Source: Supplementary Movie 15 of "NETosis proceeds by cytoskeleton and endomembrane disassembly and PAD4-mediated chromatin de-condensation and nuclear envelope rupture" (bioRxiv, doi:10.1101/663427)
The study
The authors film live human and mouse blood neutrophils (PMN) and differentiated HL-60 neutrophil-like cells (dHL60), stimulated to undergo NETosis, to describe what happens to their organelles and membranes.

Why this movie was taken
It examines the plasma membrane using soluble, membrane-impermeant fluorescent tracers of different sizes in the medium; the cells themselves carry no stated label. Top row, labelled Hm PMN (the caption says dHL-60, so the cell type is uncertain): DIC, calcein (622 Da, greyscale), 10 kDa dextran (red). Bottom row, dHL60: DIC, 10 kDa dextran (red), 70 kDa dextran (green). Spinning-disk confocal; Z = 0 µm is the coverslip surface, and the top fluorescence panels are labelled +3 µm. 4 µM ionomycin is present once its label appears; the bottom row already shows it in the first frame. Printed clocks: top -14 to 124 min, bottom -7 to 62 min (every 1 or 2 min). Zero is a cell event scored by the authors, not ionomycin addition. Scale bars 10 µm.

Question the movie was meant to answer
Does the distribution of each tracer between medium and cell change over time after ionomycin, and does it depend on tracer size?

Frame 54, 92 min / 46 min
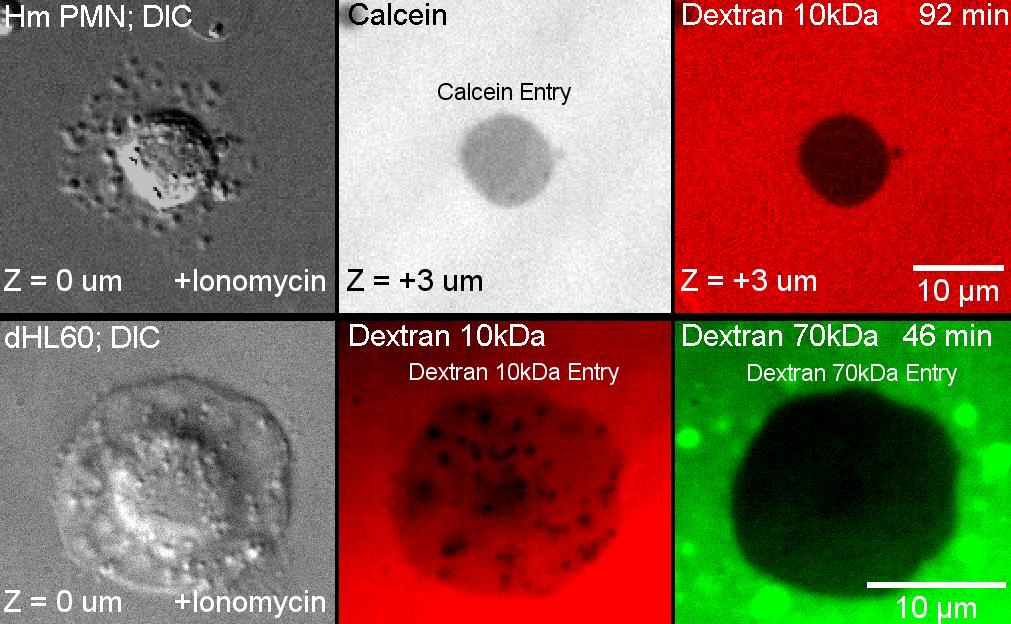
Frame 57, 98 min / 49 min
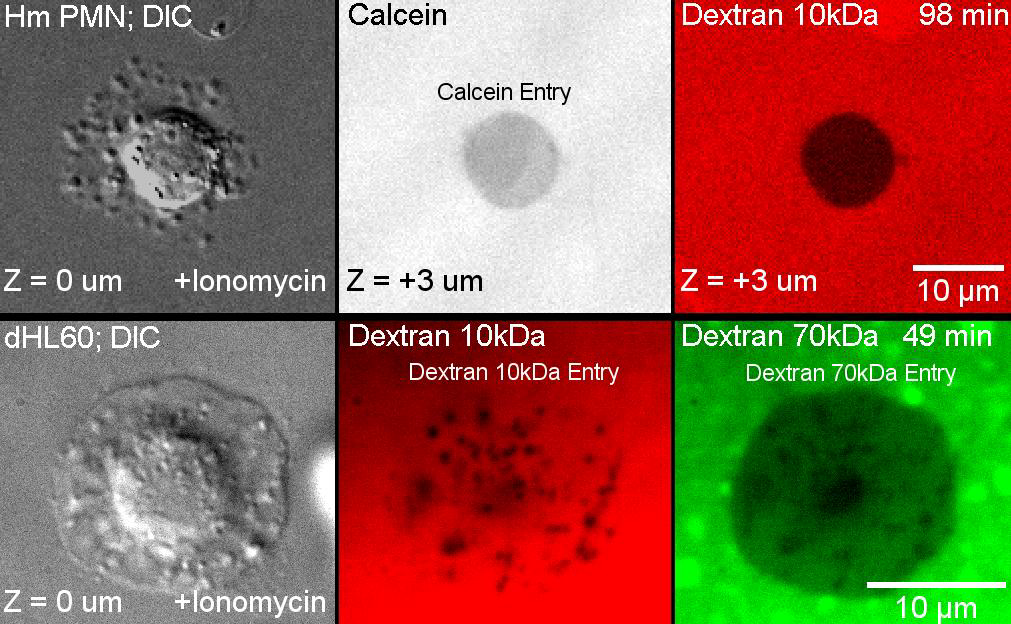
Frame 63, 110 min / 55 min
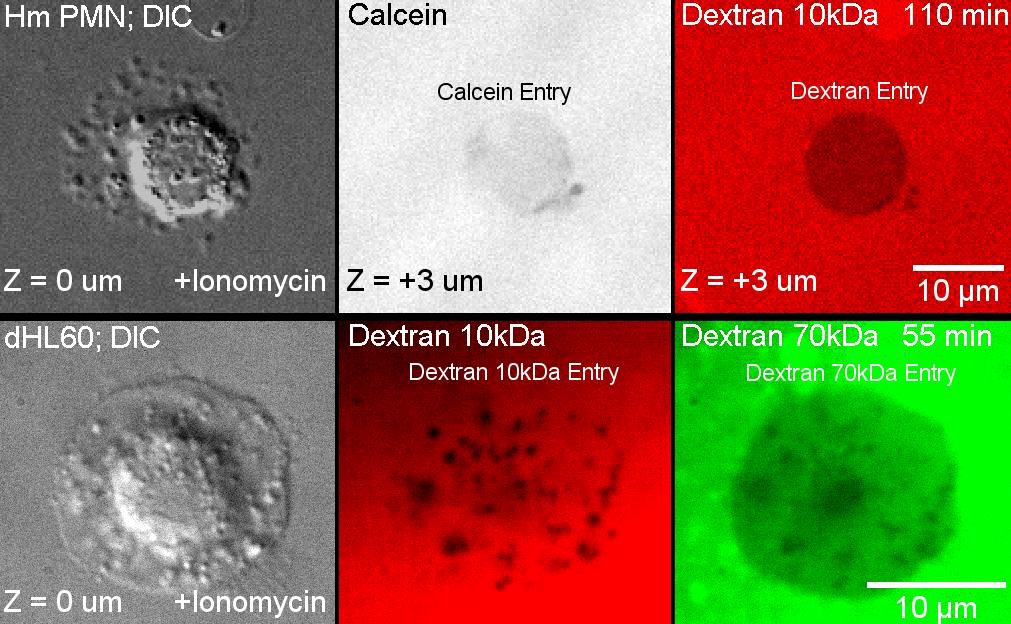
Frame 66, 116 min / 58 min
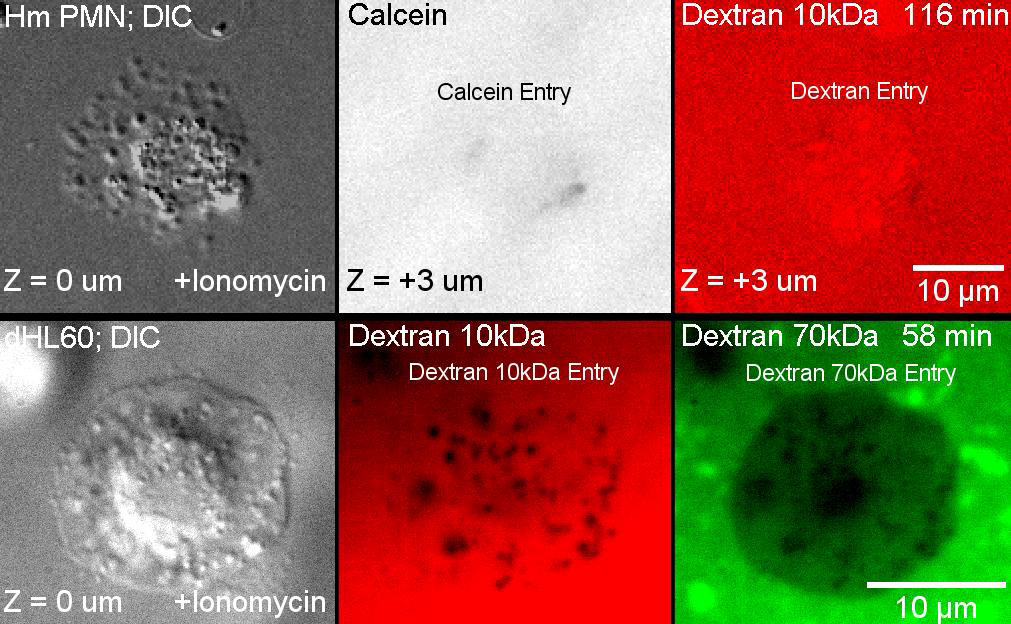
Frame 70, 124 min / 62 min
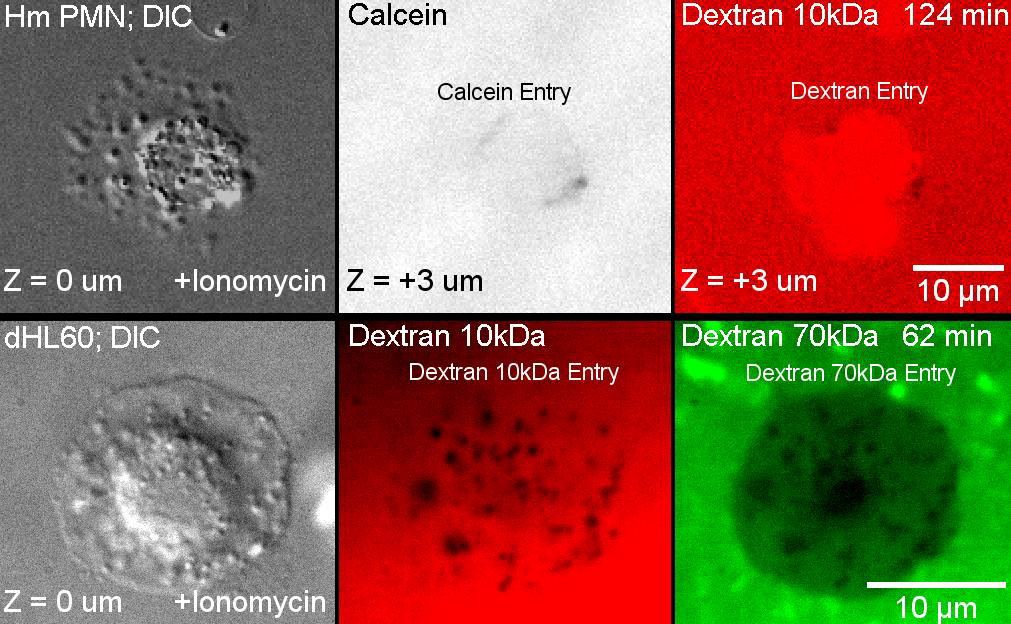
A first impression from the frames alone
10 kDa dextran becomes brighter in the cell's remains than in the medium, while calcein does not. Frames: at 116 min the dark profile turns into a lobed patch brighter than the medium, and it is clearer at 120-124 min. Calcein shows no matching excess, although its medium is close to display white. Established knowledge: passive equilibration can at most match the medium. Inference: something exposed or released at rupture retains the dextran or its dye. Decondensed chromatin is a good candidate; granule proteins or membranes are others. If so, late tracer signal reports binding as well as permeability.

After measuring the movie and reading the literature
Dextran dye gathers in a burst neutrophil's remains
In the one human neutrophil filmed with it, a 10 kDa dextran dye became brighter in the burst cell's remains than in the medium while the smaller dye calcein did not, which suggests, but does not prove, that the dextran or its dye sticks to released cell material.

The cause of this effect cannot be tested from these files: the cell's panels have no DNA label, and there is no DNase, washout or dye-swap control. What is seen is solid for one cell.

A membrane-impermeant tracer entering a leaky cell should at most equal the medium. In the one human neutrophil filmed with Alexa 594 10 kDa dextran, calcein obeys that rule and the dextran does not. At 114 min dextran is still below medium. At 116 min, as the DIC outline collapses, it is above, and over 8 min the patch grows from 111 to 185 um2, spreads beyond the former 122 um2 outline and gains 2.5-fold in integrated excess despite clipping. With the illumination gradient removed, the excess remains (+26 levels against a ring SD of 4.8), while calcein in the same pixels stays about 11 below its surroundings. Calcein is near white but under 1% clipped; on a linear display an equal excess would have saturated.

What holds the dextran? By eye, 3 of 3 mouse neutrophils printed with the same dextran show a round body brighter than medium at the nuclear position: LPS (S2F), ionomycin (S4E), Padi4 knockout (S4H). Nuclear material is therefore my best reading, at about 0.6.

Several results go against or limit it. The same-size dextran on Alexa 647 shows no excess in 2 of 2 dHL60 cells, nor does 70 kDa Oregon Green dextran in 1 of 1, by the method that finds the Alexa 594 excess. Dye, cell type and focal plane are completely confounded, so the fluorophore may be what sticks. The same dextran makes bright spots on the human cell at 0 min, where calcein has none, before chromatin is reachable; granule material may bind it. And I could not exclude SiR-DNA bleed-through by its kinetics: in Movie 1 SiR-DNA dims at its peak but its integrated signal rises 69% for a time. The absence of a bright nucleus before entry still makes bleed-through unlikely.

The paper half-shows the effect: Fig 4I prints the patch and Fig 4J's dextran curve runs off the axis at 1.0. The passages I retrieved discuss entry only. The nearest paper I opened, PMC5626807, shows polyanionic-sugar beads accumulating on NETs; PMC8110618 shows a dye carrying cargo onto dead-cell proteins. What is left as new is a soluble permeability tracer doing so at rupture. My searches covered open papers only, and the PNAS version was unreadable.

Verdict: real, uncommented and modest; useful as a caution that PMN dextran ratios near or above 1 are not pure permeability. Decisive test: Alexa 594 and Alexa 647 dextrans together in one PMN, with a DNA label and DNase.

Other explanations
1. The fluorophore is the sticky part (about 0.35; overlaps with the best explanation, which does not say which part binds). For: 4 of 4 Alexa 594 cells with excess, 0 of 2 Alexa 647 cells. Confounded: all Alexa 594 cells are PMN at +3 um; both Alexa 647 cells are dHL60 at 0 um.
2. Granule proteins or membranes are the main binder (about 0.25). For: bright spots at 0 min. Against: round nuclear-position signal in 3 of 3 mouse cells.
3. SiR-DNA bleed-through (about 0.1). The text says tracer assays used SiR-DNA-stained cells; the tracer legends do not mention it. Against: no bright nucleus in this channel before entry. A test I expected to help does not: in Movie 1 human PMN, peak SiR-DNA excess falls (97 at frame 30, 58 at 60, 42 at 120) but its integrated signal rises 69% between frames 30 and 60, so growth of integrated signal does not exclude bleed-through.
4. Dye brightening without enrichment, or autofluorescence (about 0.1). Not excluded.
5. Illumination, focus or display change (below 0.03): medium stable, calcein flat, gradient-corrected.

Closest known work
Nearest: PMC5626807 (opened): fluorescent beads coated with polyanionic polysialic acid accumulate on fixed and native NETs (about 97% of signal on NETs); uncoated beads do not. Same: a fluorescent sugar polymer labels NETs. Differs: beads, not soluble dextran; no time course; not a permeability assay.
PMC8110618 (opened): cyanine dye IRDye800CW carries its cargo onto intracellular proteins of cells that lost membrane integrity. Same: dye-driven dead-cell binding. Differs: dye, peptide cargo, no neutrophils.
PMC8720079 (passages read): Texas Red 10 kDa dextran enters dying L929 cells, by flow cytometry. Differs: no comparison with medium or nuclear retention in the passages read.
PMC7744542 (listing only): small polyanions bind NET histones.
Left as new: a soluble 10 kDa permeability tracer exceeding the medium at neutrophil rupture, in 1 filmed cell and 3 printed cells.

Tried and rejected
Clipped calcein hiding an equal excess: rejected. Global brightness, gradient or focus change: rejected. A general property of 10 kDa dextran: came out against, 0 of 2 Alexa 647 cells (same method finds the Alexa 594 excess). Excluding SiR-DNA bleed-through by growing integrated signal: failed, Movie 1 SiR-DNA also rises transiently. Spot-count control in a check failed because of the illumination gradient. Movie 3 decoded, not analysed.

